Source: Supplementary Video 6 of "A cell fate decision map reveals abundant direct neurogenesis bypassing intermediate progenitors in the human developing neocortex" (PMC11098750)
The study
Basal radial glial (bRG) cells are neural progenitors of the developing human neocortex. The authors film single bRG cells in slices of human fetal cortex and of cerebral organoids grown from human iPS cells, then fix and immunostain the same slices for SOX2 (bRG cells), EOMES (intermediate progenitors) and NEUN (neurons), to assign a fate to each filmed daughter cell.

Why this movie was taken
It is one of the example divisions used to map bRG division modes in organoids. No drug treatment is mentioned. A retrovirus makes infected cells express GFP, shown in white on black; it fills the cell and does not report fate. The stains are not in the movie. The method is spinning-disk imaging with a 20x objective; each frame is a maximum projection of an 80-100 µm stack. Single panel; the printed clock, read as hours:minutes, runs from 00:00 to 44:00. Scale bar 20 µm. The organoid's exact age and the tissue orientation are not stated for this clip.

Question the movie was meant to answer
How does a labelled bRG cell behave and divide over about two days, and what becomes of its daughters?

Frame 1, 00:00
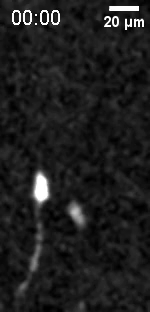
A bright, GFP-filled cell, presumably the bRG cell to be followed, is in interphase: its elongated soma, about 20 by 10 µm, tapers into one thin process at least 60 µm long, and it shows none of the rounding expected in mitosis. bRG cells are progenitors that have left the ventricular surface and sit in the outer subventricular zone or its organoid equivalent. In fetal cortex many keep a basal process toward the pial side, while others carry an apical process or both. Tissue orientation is not given, so I can't say which this one is, and a faint second process could be lost in the background.

In other work, bRG cells often jump their soma along the process just before dividing (mitotic somal translocation, driven by actomyosin), then round up and split. Daughters may stay SOX2-positive progenitors, become EOMES-positive intermediate progenitors or become NEUN-positive neurons, and this balance sets how many neurons the cortex gains. Filming shows the division and how the daughters behave, but GFP only fills the cell, so fate must come from the later stains.

A dimmer labelled cell lies about 25 µm away with no resolvable process. It could be a neighbour or an earlier relative; this frame cannot tell.

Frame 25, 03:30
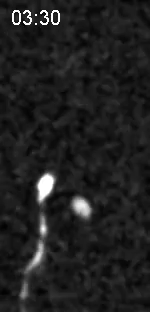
The bRG cell stays in interphase and holds its position to within a few micrometres for these three and a half hours. Its soma shortens a little and then tapers into the process again, without the sustained rounding of mitosis or the long, fast jump of mitotic somal translocation. The process persists but is not static: it bends, brightens and carries swellings at changing positions. These probably reflect cytoplasm or organelles moving along it together with local changes in calibre, though GFP, as a filler, cannot separate the two.

The dimmer neighbour changes more. It stays a narrow spindle until 02:15; at 02:30 it becomes a shorter, broader oval, and it brightens. Pulling in its ends as it prepares for mitosis would produce this, but so would a pause in migration or a turn within the slice. Thickening stacks more GFP along the line of sight, and continued GFP expression could add to the signal. No cleavage is visible in either cell, and their relationship remains unknown.

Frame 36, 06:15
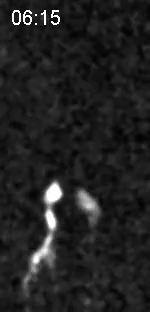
The bRG cell first backs away from its process and then moves into it again, without entering a visible mitosis. By 04:00 its soma has shifted about 9 µm away from a small bead on the process, while the neighbour hardly moves. The bead then enlarges into a spindle-shaped swelling roughly 14 µm long. Meanwhile the soma, elongated until about 05:30, draws in its far end and compacts toward the swelling, reversing by about 14 µm, so the net gain over the interval is only about 5 µm. Cytoplasm is probably being pushed or carried into the process, perhaps with actomyosin contracting the rear. In other migrating neural cells, a swelling ahead of the nucleus can hold the centrosome and precede a nuclear jump, so this could prepare for translocation. Reversible varicosity or stress beading is also possible. Its gradual growth from a bead argues against a new daughter, though the nucleus cannot be located.

Farther along, the process develops a short side branch, suggesting local protrusion, unless another faint process overlaps it.

The dimmer neighbour lengthens again and extends a tapering tail, which weakens the idea that it was rounding for mitosis; a pause or turn fits better.

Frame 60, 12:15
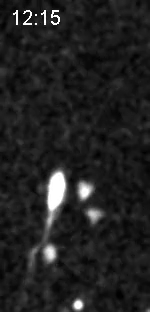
The bRG cell draws its cytoplasm back toward the soma without dividing. By 06:45 the swelling has joined an elongated soma, and smaller bulges then come and go near its base. Between 07:00 and 07:15 the process takes on a sharp, step-like kink just as both cells shift together by several micrometres, so movement of the tissue around it probably contributes. By 12:15 the soma is a smooth spindle about 25 µm long above a thinner, dimmer process. It makes no net jump, so the earlier swelling was reversible rather than the start of translocation. The fuller soma could reflect returned cytoplasm or growth before mitosis, though saturated GFP may exaggerate its width.

The dimmer neighbour stretches into a crescent by 10:15, becomes two swellings joined by a thin bridge at 11:15, and appears as two bodies about 17 µm apart at 12:15. Division is possible, with rounding perhaps brief, but none is seen here; a stretched cell with an unresolved bridge, or fragmentation, would look similar. Around 11:30 a faint fibre also descends from its lower end.

The supposed side branch separates into a compact body beside the kink and brightens by 10:45. It could be an overlapping cell or a detached piece.

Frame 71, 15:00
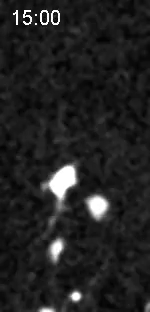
The bRG cell remodels its soma and process but does not divide. Its smooth spindle shortens and becomes angular. A side protrusion grows by 13:15, is mostly withdrawn by 14:30, and a faint stub lies on the same side at 15:00, suggesting repeated local actin-driven protrusion. The process thins and beads, and its kinked far stretch fades from view after 13:15. Retraction is possible, but so is thinning below detection or movement out of the imaged depth. At the opposite end, faint strands appear above the soma, most clearly from 14:45, so the cell may be starting to extend or refill a second process there as the first one weakens. Without sustained rounding, mitosis has not visibly begun.

The dimmer neighbour corrects my suggestion of division: its two bodies are replaced at 13:15 by one rod spanning both positions, so they were probably swellings of one stretched cell. It then compacts toward the lower end into a brighter, nearly round body, much as a migrating cell gathers its soma forward. Rounding for mitosis would look similar.

The compact body beside the process elongates roughly along it, but its identity stays open.

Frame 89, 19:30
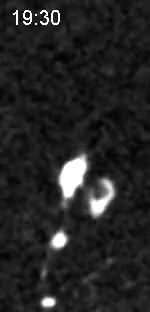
The bRG cell remodels its polarity without dividing. By 15:45 its long process has dropped below detection near the soma, and the soma widens sideways and keeps a faint protrusion above. From 16:00 it extends a thick arm with a dark gap in it toward the dimmer neighbour, and between 16:30 and 17:00 the two cells touch or overlap in projection through a thin bridge; by 17:15 they have parted. The cell lengthens again by 18:00 into a spindle with a process at its upper end. A thin lower process is visible again by 18:45, while the upper one has faded to a short tip by 19:30. Actin-driven arms were probably tried and withdrawn before the long axis was re-established. The brief compaction never led to cleavage.

The dimmer neighbour, rather than rounding for mitosis, becomes triangular, then concave, and from about 17:45 grows an arm that curves around a dark space. It may be wrapping an unlabelled cell or debris, or swelling around a vacuole; GFP cannot distinguish these. A faint, winding fibre below it around 17:00 suggests that it has a long thin process.

The compact body now carries its own thin tail, so a free fragment is less likely than a small cell or a varicosity on a process.

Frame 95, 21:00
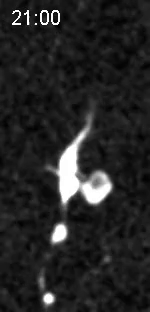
The bRG cell enters mitosis and divides. It is still angular at 19:45 but a smooth sphere at 20:00 and 20:15, as expected when cortical actomyosin tension and osmotic swelling round a cell for spindle assembly. It elongates by 20:30, probably in anaphase, and a furrow pinches its middle by 20:45, consistent with a contracting actomyosin ring. It rounds almost in place, without visible mitotic somal translocation. The daughters separate along the former process axis; abscission cannot be resolved.

By 21:00 they have flattened against each other. The upper daughter carries a long process that appears within about 15 minutes, so GFP-containing cytoplasm probably refilled a thin retained fibre, though rapid outgrowth is possible. The lower daughter has a faint process toward the compact body, and short side protrusions emerge near their junction. This asymmetry in shape does not establish different fates.

The neighbour's arm closes into a ring around its dark space, still compatible with engulfment or a vacuole.

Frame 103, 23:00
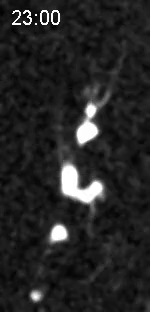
The two daughters part, and only the upper one moves away. It stays pressed against its sister until 22:15, while its process gathers a swelling near the end and then sends a fine branch beyond it. By 22:45 its soma has shifted into this process with a tapering rear, and by 23:00 it has compacted behind the swelling, with thin, branched processes ahead. This slow preparation and fast soma shift resemble saltatory neural migration, in which microtubules pull and actomyosin pushes the nucleus forward, although the nucleus isn't visible here. Abscission is probably complete, but a thin bridge could go undetected. Motility alone doesn't establish neuronal fate.

The lower daughter stays put and shows a faint upward process at 22:45. A strand transiently joins it to the compact body, favouring a varicosity on its lower process, though contact with another cell remains possible.

The neighbour's ring opens into a hook touching the lower daughter, weakening the engulfment and vacuole readings and favouring a transient arm.

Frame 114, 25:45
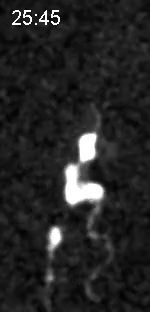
The upper daughter reverses its advance and returns partway to its sister. Its soma first draws the leading swelling back in: the bead narrows by 24:00, becomes a thick neck at 24:30 and leaves only a thin process by 24:45. The soma settles back by roughly half its length and sends out a short rear process from about 24:30, and by 25:45 its rear end touches or nearly touches the lower daughter. This weakens my saltatory migration reading, because the soma never followed the swelling forward. Reversed cytoplasmic flow and pulling by the rear process are plausible, as is recoil along a retained bridge.

The lower daughter stays put and loses its faint upward process. Against it, the neighbour's hook flattens, and a winding process beneath that arm becomes visible over a long distance. Faint parts of the same course could already be seen around 17:00, before either daughter existed, so GFP filling or thickening of an existing fibre is likelier than new growth.

The compact body's tail becomes continuous and beaded, fitting a varicosity or a small cell with its own process.

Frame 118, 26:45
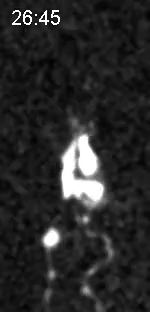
The two daughters slide past each other, so they now lie side by side with opposite polarity. The upper daughter keeps its upper end in place while its lower end pushes down beside its sister, and its soma changes from a block to a teardrop with most of its bulk low. A faint rear stub precedes this advance at 26:00, favouring a leading protrusion that cytoplasm, perhaps with the nucleus, then fills. Recoil along a retained bridge looks less likely, because the cell passes its sister's tip rather than being drawn onto it. Its old upper process dims to short, faint tips, probably by thinning or withdrawal.

The lower daughter, previously static, steadily extends upward and tapers by 26:45, probably by actin-driven growth. A dark gap between the somata argues against fusion.

Where the neighbour abuts the lower daughter, a faint veil spreads beneath its arm from 26:15. The winding process below swells at 26:30, then shows an isolated bead, suggesting local cytoplasmic flow or beading. The compact body rounds up without dividing.

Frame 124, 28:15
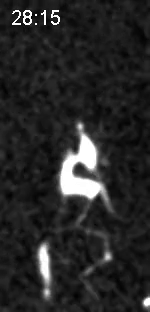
The two daughters keep rebuilding their polarity, and neither divides or moves away. A bead gathers from 27:30 where their upper tips converge. At 27:45 fine strands reach from it to both cells, so its owner is uncertain, but at 28:00-28:15 it sits on the upper daughter's tip and shrinks, so it is probably a swelling of that cell. From 27:30 a straight process also grows downward past the neighbour. At 28:00 it traces back to the upper daughter's pointed lower end, so this cell is probably becoming bipolar, though a fibre from the neighbour could overlap. The lower daughter's upward extension peaks near 27:15, then withdraws to a blunt end against its sister, indicating exploratory growth and retraction.

A strand links the lower daughter to the compact body most clearly at 27:45, then is interrupted at 28:00 and faint by 28:15. The body meanwhile stretches into a rod and shifts down its tail, absorbing a smaller bead. Cytoplasm flowing along the daughter's process would explain this, as would a small cell migrating along it; severing is unproven.

The winding process now runs continuously into the neighbour's underside, so it probably belongs to that cell, and the earlier isolated bead was part of it.

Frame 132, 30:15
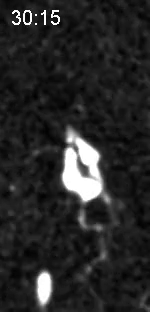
The upper daughter shifts cytoplasm from its upper end toward its lower process without dividing. It draws in its tip bead by 28:30, compacts into a block at 29:00, then tapers ever more thickly into the straight process running past the neighbour. This continuity strengthens my view that the process is its own, although the far stretch has dimmed by 30:15. Its soma barely advances, so this is a change of polarity rather than migration.

The lower daughter regrows upward, especially from 29:30, until it lies along its sister at 30:15. A faint peak above the pair and a thin sideways fibre could be new protrusions, but their owner is unclear. The neighbour fills out its concave underside into a point that feeds the winding process, whose main bends stay in place, probably held by surrounding tissue.

The compact body absorbs its lower bead, passes through angular shapes and becomes a smooth oval farther down. With its strand to the lower daughter no longer visible, a small migrating cell now seems likelier than a varicosity. It shows no cleavage.

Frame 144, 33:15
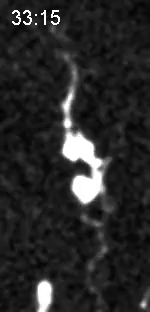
The lower daughter now migrates up past its sister in two steps. Its upward extension reaches the pair's apex by 30:45, and a large bulb forms there at 31:15, joined to the rear by only a thin bridge. The rest of the soma then follows: it pulls free of the neighbour by 32:15 and shortens into the top of the pair by 33:15. Cytoplasm, and probably the nucleus, has moved into the leading swelling while actomyosin contracts the rear. Unlike the upper daughter's earlier attempt, this one is completed, so saltatory migration fits here, though it does not establish neuronal fate. A process grows or refills ahead of it from 31:15, so the earlier faint peak probably belonged to this cell.

The upper daughter sends a swelling down its lower process, brightest at 31:45-32:15, and then the process fades, suggesting withdrawal or thinning. By 33:15 the sisters' outlines overlap, hiding their boundary.

The neighbour rounds up while its winding process dims near the soma; no cleavage is seen. The compact body shifts slightly farther along its thickening tail, consistent with slow migration.

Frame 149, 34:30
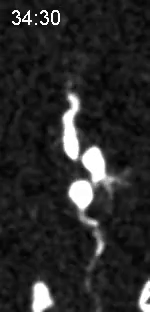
The two daughters now separate clearly, with the lower one taking the lead. Since they overlapped earlier, I assign identities by their processes: the cell ahead carries the upward process, while the one behind keeps the downward end of the upper daughter. The lower daughter begins a second saltatory-like cycle: a swelling forms in its leading process by 33:30 with a short side branch, grows, and merges with the slimming soma by 34:15, giving a long rod. The branch withdraws, probably as one leading direction is stabilized. Its rear has hardly advanced, so cytoplasm has moved forward before the rear has followed. A faint trailing strand at 34:00 is gone by 34:15.

The upper daughter draws its thick lower end into a teardrop, then spreads fine processes from that end, probably actin-based exploration pointing away from its sister.

The neighbour stays rounded without cleaving, while its winding process brightens and swells locally, suggesting that cytoplasm is refilling it. The compact body becomes angular again.

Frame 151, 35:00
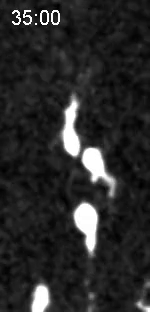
The neighbour makes a rapid soma jump down its winding process. Until 34:30 it is a compact, nearly round cell; a swelling in the process then thickens by 34:45 as the soma starts toward it, and within the next 15 minutes the soma's rear moves about 11 µm, more than half its diameter, and the soma joins the swelling, leaving a short, thick leading end. Actomyosin contraction at the rear probably drives the nucleus forward. A rounded cell jumping along one long fibre fits mitotic somal translocation, the step a bRG cell takes just before dividing; the leading swelling equally fits a saltatory migration step, and no cleavage is seen yet. The process straightens near the soma, so its bends were less firmly anchored than I suggested, probably giving way under tension.

The upper daughter replaces its spray of fine processes with one thick, bent process and a short stub, consistent with stabilizing one exploratory branch. The lower daughter's leading swelling thins while its bulk stays at the rear, so its second cycle has stalled for now. The compact body narrows into a rod.

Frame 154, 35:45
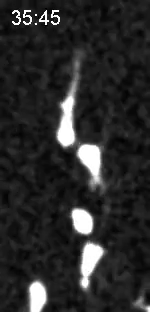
The neighbour divides, so its jump at 35:00 is best read as mitotic somal translocation. Within 15 minutes of that jump it draws in its thick leading end and rounds up, having moved about 19 µm since 34:30, and its lower process thins to faint beads. It lengthens slightly along that axis at 35:30, perhaps in late metaphase or early anaphase, and by 35:45 two separate bodies replace it. Cytokinesis fell between these times, so no furrow is seen and abscission is unresolved. The jump, rounding and lower process suggest a bRG-like progenitor; in cortical tissue such jumps usually run along the basal process, which one daughter then keeps (PMC6710321). The lower daughter already tapers into a beaded stretch where the process lay, so it probably inherited and refilled that fibre, while the upper one is compact without a visible process. This asymmetry doesn't assign fate.

In the first pair, the leading sister quickly extends or refills a long upward process by 35:15, and its rear advances modestly, so its stalled cycle is partly resuming. The trailing sister's bent process thins to a frayed stub, so that branch was not stabilized.

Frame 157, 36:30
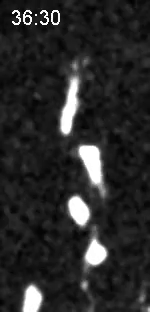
The neighbour's lower daughter becomes bipolar after division. Its tapered lower end withdraws into a compact soma, while the beaded fibre below reappears farther down by 36:00 and is brightest at 36:15. This supports inheritance of the mother's process, refilled with cytoplasm. A faint strand from its upper end points to its sister at 36:00 and could be an intercellular bridge, but by 36:30 it ends freely beside her, so a new upward process is likelier. The upper daughter shifts away and becomes a smooth oval with no resolvable process. This contrast in shape still doesn't assign fates.

In the first pair, the leading sister completes its delayed second saltatory-like step. Its leading swelling is pinched off from the rear by a narrow neck at 36:00, then merges with it by 36:15 as the rear advances, probably through actomyosin contraction. Ahead, the process ends in a small swelling, then two faint tips, suggesting exploration. The trailing sister stays put and resolves its frayed end into one thin process.

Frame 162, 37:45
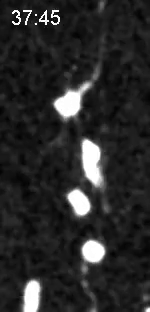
The leading sister of the first pair stops advancing and switches its leading process. It probes sideways at 36:45, then draws in both ends of its rod until the soma is compact by 37:45, with its centre barely moved. A diagonal branch appears by 37:15 and thickens as the old upward tip shrinks to specks, and by 37:45 it runs into a long process leaving the field. That much length within 15 minutes favours cytoplasm refilling a thin existing fibre over new growth. Choosing one branch and withdrawing the other is a common way for migrating neural cells to change course. Fine rear fibres also appear, so the cell may be becoming multipolar.

The trailing sister stays in place, frays and then re-extends its lower process. A faint strand between the sisters at 37:15 is gone by 37:30, so it gives little evidence of lasting contact.

The neighbour's lower daughter withdraws its upward process by 37:30 and rounds up while keeping its beaded lower fibre, so its bipolar shape was temporary. Only two hours after division, this rounding is unlikely to be another mitosis. Its sister remains a process-free oval.

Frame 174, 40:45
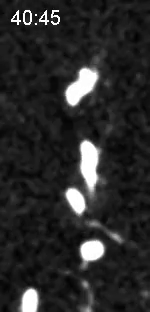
The leading sister of the first pair runs a third saltatory-like cycle along the diagonal branch, supporting that change of course. It withdraws its rear fibres and a small side bud, thickens the branch by 38:45, and gathers a swelling there by 39:15, separated from the soma by a neck. The swelling and soma then merge slowly into a bilobed body by 40:45 as the long process fades. The rear advances only modestly, probably because contraction is weak or the swelling is partly drawn back.

The trailing sister stays put while its lower end fans out sideways near 39:15, then returns to a single taper, suggesting failed exploration.

The neighbour's upper daughter no longer looks process-free: it extends a short upward tip that is gone by 40:45, and a fibre beneath it arcs toward its sister, then points sideways past her with a thickened end. The gap at its base leaves ownership uncertain. The lower daughter remains rounded and undivided; a faint side branch appears on its lower fibre, unless another fibre crosses there.

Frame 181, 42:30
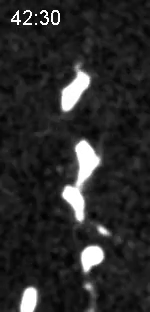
The leading sister of the first pair stalls again, ending its third cycle with little net advance. Its two lobes smooth into one rod by 41:00, and the soma then settles back by about 4 µm, giving up part of what it had gained. Its front then tests short sideways tips at 41:15 and a thicker upward protrusion that peaks at 41:30-42:00 and shrinks to a stub, probably actin-driven probing that has not yet produced a lasting process.

The trailing sister moves cytoplasm into its upper soma, which broadens and gains a side corner, while its lower end tapers into fibres that reach the neighbour's upper daughter by 42:15. The two cells now touch or overlap in projection.

That upper daughter points its lower end toward the sideways fibre, almost closing the gap at 41:00-41:30, so the fibre is probably its own. The fibre then breaks up into beads, suggesting thinning or local retraction, while the soma lengthens and bends. The lower daughter leaves its rounded state without cleaving and becomes a teardrop directed into its inherited fibre, perhaps preparing to move along it.

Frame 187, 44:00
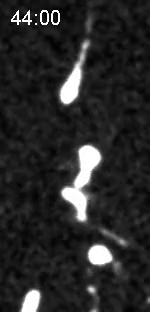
The leading sister of the first pair regains a single leading process. A long, faint process appears ahead of it by 42:45, probably a thin fibre refilled with cytoplasm. Its front then narrows into a thick, beaded stretch, leaving a teardrop soma whose rear has moved up by only about 5 µm. This resembles the start of another saltatory-like cycle.

The trailing sister loses its side corner and, by 44:00, gathers a second lobe at its lower end, behind a neck and against the neighbour's upper daughter. That daughter's sideways fibre refills by 43:00, so its beading was reversible.

The neighbour's lower daughter draws in its point by 43:30 instead of moving along its inherited fibre, which stays beaded. It then shifts slightly sideways, with a faint patch beside it suggesting a new protrusion.

The first pair ends 23 hours after birth with neither sister having visibly divided again. Their different motility doesn't settle fate; the stains must.

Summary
GFP fills what is presumably a bRG cell, a progenitor that remodels its processes, rounds up, divides and leaves daughters that must repolarize. For almost 20 hours it stays in interphase, shifting cytoplasm between soma and process; its long lower process fades from about 13:15, short arms come and go, and an upper process shows from about 17:45 to 19:00. It is round at 20:00-20:15 and furrowed by 20:45, with no visible mitotic somal translocation. The upper daughter soon shows a long process, advances, then turns back by 25:45. The sisters lie side by side by 26:45, and the lower one passes its sister between 30:15 and 33:15. It then migrates in saltatory-like steps, probably by filling a leading swelling and contracting its rear, while the other largely stays put. The neighbour jumps down its process at 35:00 and divides by 35:45; its lower daughter appears to inherit that process. At 44:00 no daughter has visibly divided again.

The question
The movie answers the question partly. Behaviour and division are clear: one labelled cell divides once, around 20:45, after long interphase remodelling (undivided at 19:30, two daughters by 21:00). The daughters part by 23:00, come back together by 25:45, and separate again from 34:00, ending about 50 µm apart (44:00). One is mobile with a long leading process; the other is mostly stationary. Their identities are inferred through the overlap near 33:15. A second progenitor-like cell divides by 35:45, but its relation to the first is unknown. Fates are not shown: GFP does not report them, and neither motility nor process inheritance separates SOX2, EOMES and NEUN outcomes. Only the matched stains can.

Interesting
First, the filmed cell divides nearly in place, moving no more than about 3 µm in the hour before and during rounding, whereas the neighbour travels about 19 µm just beforehand (34:30-35:15). Even that is short beside the roughly 90 µm jump in the study's own translocation example. Translocation may depend on a robust process, which the filmed cell had lost from view, or on progenitor type. The contrast is clear, but it rests on two cells. Many divisions could be scored for process calibre, with a membrane reporter and actomyosin inhibition.

Second, long processes appear within 15 minutes (21:00, 37:45), beaded ones fill again (43:00), and the neighbour's winding fibre is faintly traceable around 17:00, hours before it becomes obvious. Thin fibres may persist below detection, so GFP alone could miscount process inheritance and bRG morphology. I am moderately confident; rapid growth or movement in depth could contribute. Membrane-targeted label with finer time and depth sampling would test it.

Third, the sisters reverse roles: the first to advance turns back, and the other overtakes it (30:15-33:15). Early motility may therefore predict fate poorly, and sister contact might influence polarity. The reversal is fairly secure, contact signalling speculative. Two-colour sister labelling, a nuclear marker, and ablation of one sister, followed by fate stains, would test this.

